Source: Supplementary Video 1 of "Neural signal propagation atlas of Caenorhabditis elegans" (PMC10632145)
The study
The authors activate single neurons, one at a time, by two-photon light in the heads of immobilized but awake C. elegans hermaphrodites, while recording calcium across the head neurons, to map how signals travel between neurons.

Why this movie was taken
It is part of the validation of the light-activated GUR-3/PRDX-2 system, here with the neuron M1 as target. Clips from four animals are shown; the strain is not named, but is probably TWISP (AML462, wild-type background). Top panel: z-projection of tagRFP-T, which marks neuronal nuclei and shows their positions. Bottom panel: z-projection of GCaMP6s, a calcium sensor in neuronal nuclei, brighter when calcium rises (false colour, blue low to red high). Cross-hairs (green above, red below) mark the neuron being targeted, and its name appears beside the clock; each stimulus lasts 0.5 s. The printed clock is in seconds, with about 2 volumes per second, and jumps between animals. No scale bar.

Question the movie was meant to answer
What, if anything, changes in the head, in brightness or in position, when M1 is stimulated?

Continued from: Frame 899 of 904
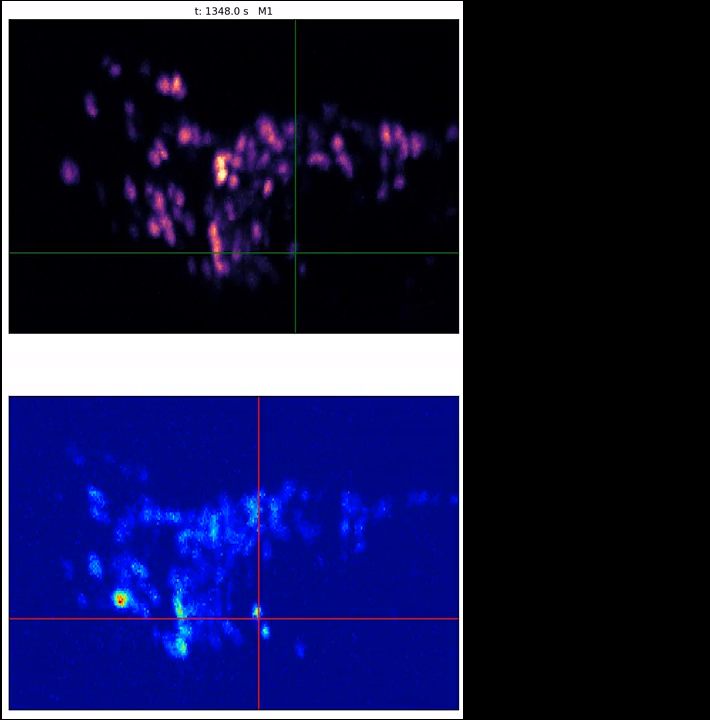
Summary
M1 is a cholinergic pharyngeal motor neuron that in other work excites anterior pharyngeal muscle (PMC8331187). Here GUR-3/PRDX-2 probably lets a 0.5 s light pulse depolarize it, so that transmitter release contracts unlabelled muscle and pulls nearby neurons out of place. All four heads were still beforehand and deformed afterwards. In the first, nuclei shifted in the volume in which M1 was first named (383.0 s), relaxed and pulled again, and came to rest after a last step at 386.0 s. M1's GCaMP6s rose two- to threefold from 384.0 s and stayed high to the end. In the second, a local squeeze appeared at 518.5 s, 1.5 s after M1 was named, and had mostly recoiled by 521.0 s, with no detectable calcium rise. In the third, movement began at 793.0–793.5 s, 2.5–3 s after naming, again without a visible M1 signal. In the fourth, nuclei jumped at 1346.5 s, 2.5 s after naming, as M1's GCaMP6s climbed to about twice baseline. Movement was therefore consistent in all four animals, and M1 calcium rose in two.

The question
Position changes: nuclei shift unequally after M1 is targeted in all four animals (frames 279–335, 521, 691–715 and 899), by up to about half a nuclear width, against quiet baselines before it (frames 267, 447, 627 and 845). This is good evidence for a contraction that follows stimulation, although its delay varies. Brightness changes less reliably: M1's GCaMP6s rises without a matching tagRFP-T rise in the first and fourth animals (frames 289–335 and 877–899), but not detectably in the second or third, where the cross-hair or display scale could hide it. Most other neurons stay near baseline. A chance pump is unlikely four times, and in another immobilized preparation spontaneous pumping was suppressed (PMC8331187). That M1 causes the contraction through muscle is likely but unproven, because muscle is unlabelled and no clip clearly shows a control pulse, so direct effects of light, including through native light receptors such as LITE-1, remain possible.

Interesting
1. The delay from M1 being named to clear movement ranged from less than 0.5 s in the first animal to about 3 s in the third. M1 may need different times to depolarize enough, the muscle may differ in readiness, or the pulse may reach M1 unevenly. I am fairly sure of the delays to within about 0.5 s, but not of the cause. Repeated pulses of graded strength in one animal, with faster imaging of M1's axon and pharyngeal muscle, would test it.

2. In the first and fourth animals M1's nuclear GCaMP6s stayed high while the tissue was already moving back. Calcium may clear slowly from the nucleus, M1 may stay depolarized while the muscle adapts, or transmitter release may stop early. I am fairly sure of the overlap. Imaging calcium in M1's axon and in muscle, and silencing M1 shortly after the pulse, would help separate these.

3. In the second and fourth animals a brief halo or streak appeared in the GCaMP6s channel around M1 one volume before its name. It is probably sensor excited by the stimulating light, which would date the pulse about 0.5 s earlier than the name and mean that light reaches beyond M1's nucleus. I am confident of the flash and moderately so of its cause. Targeting just beside M1, and pulsing animals that lack GUR-3/PRDX-2 or native LITE-1, would show whether light spread matters for the contraction.

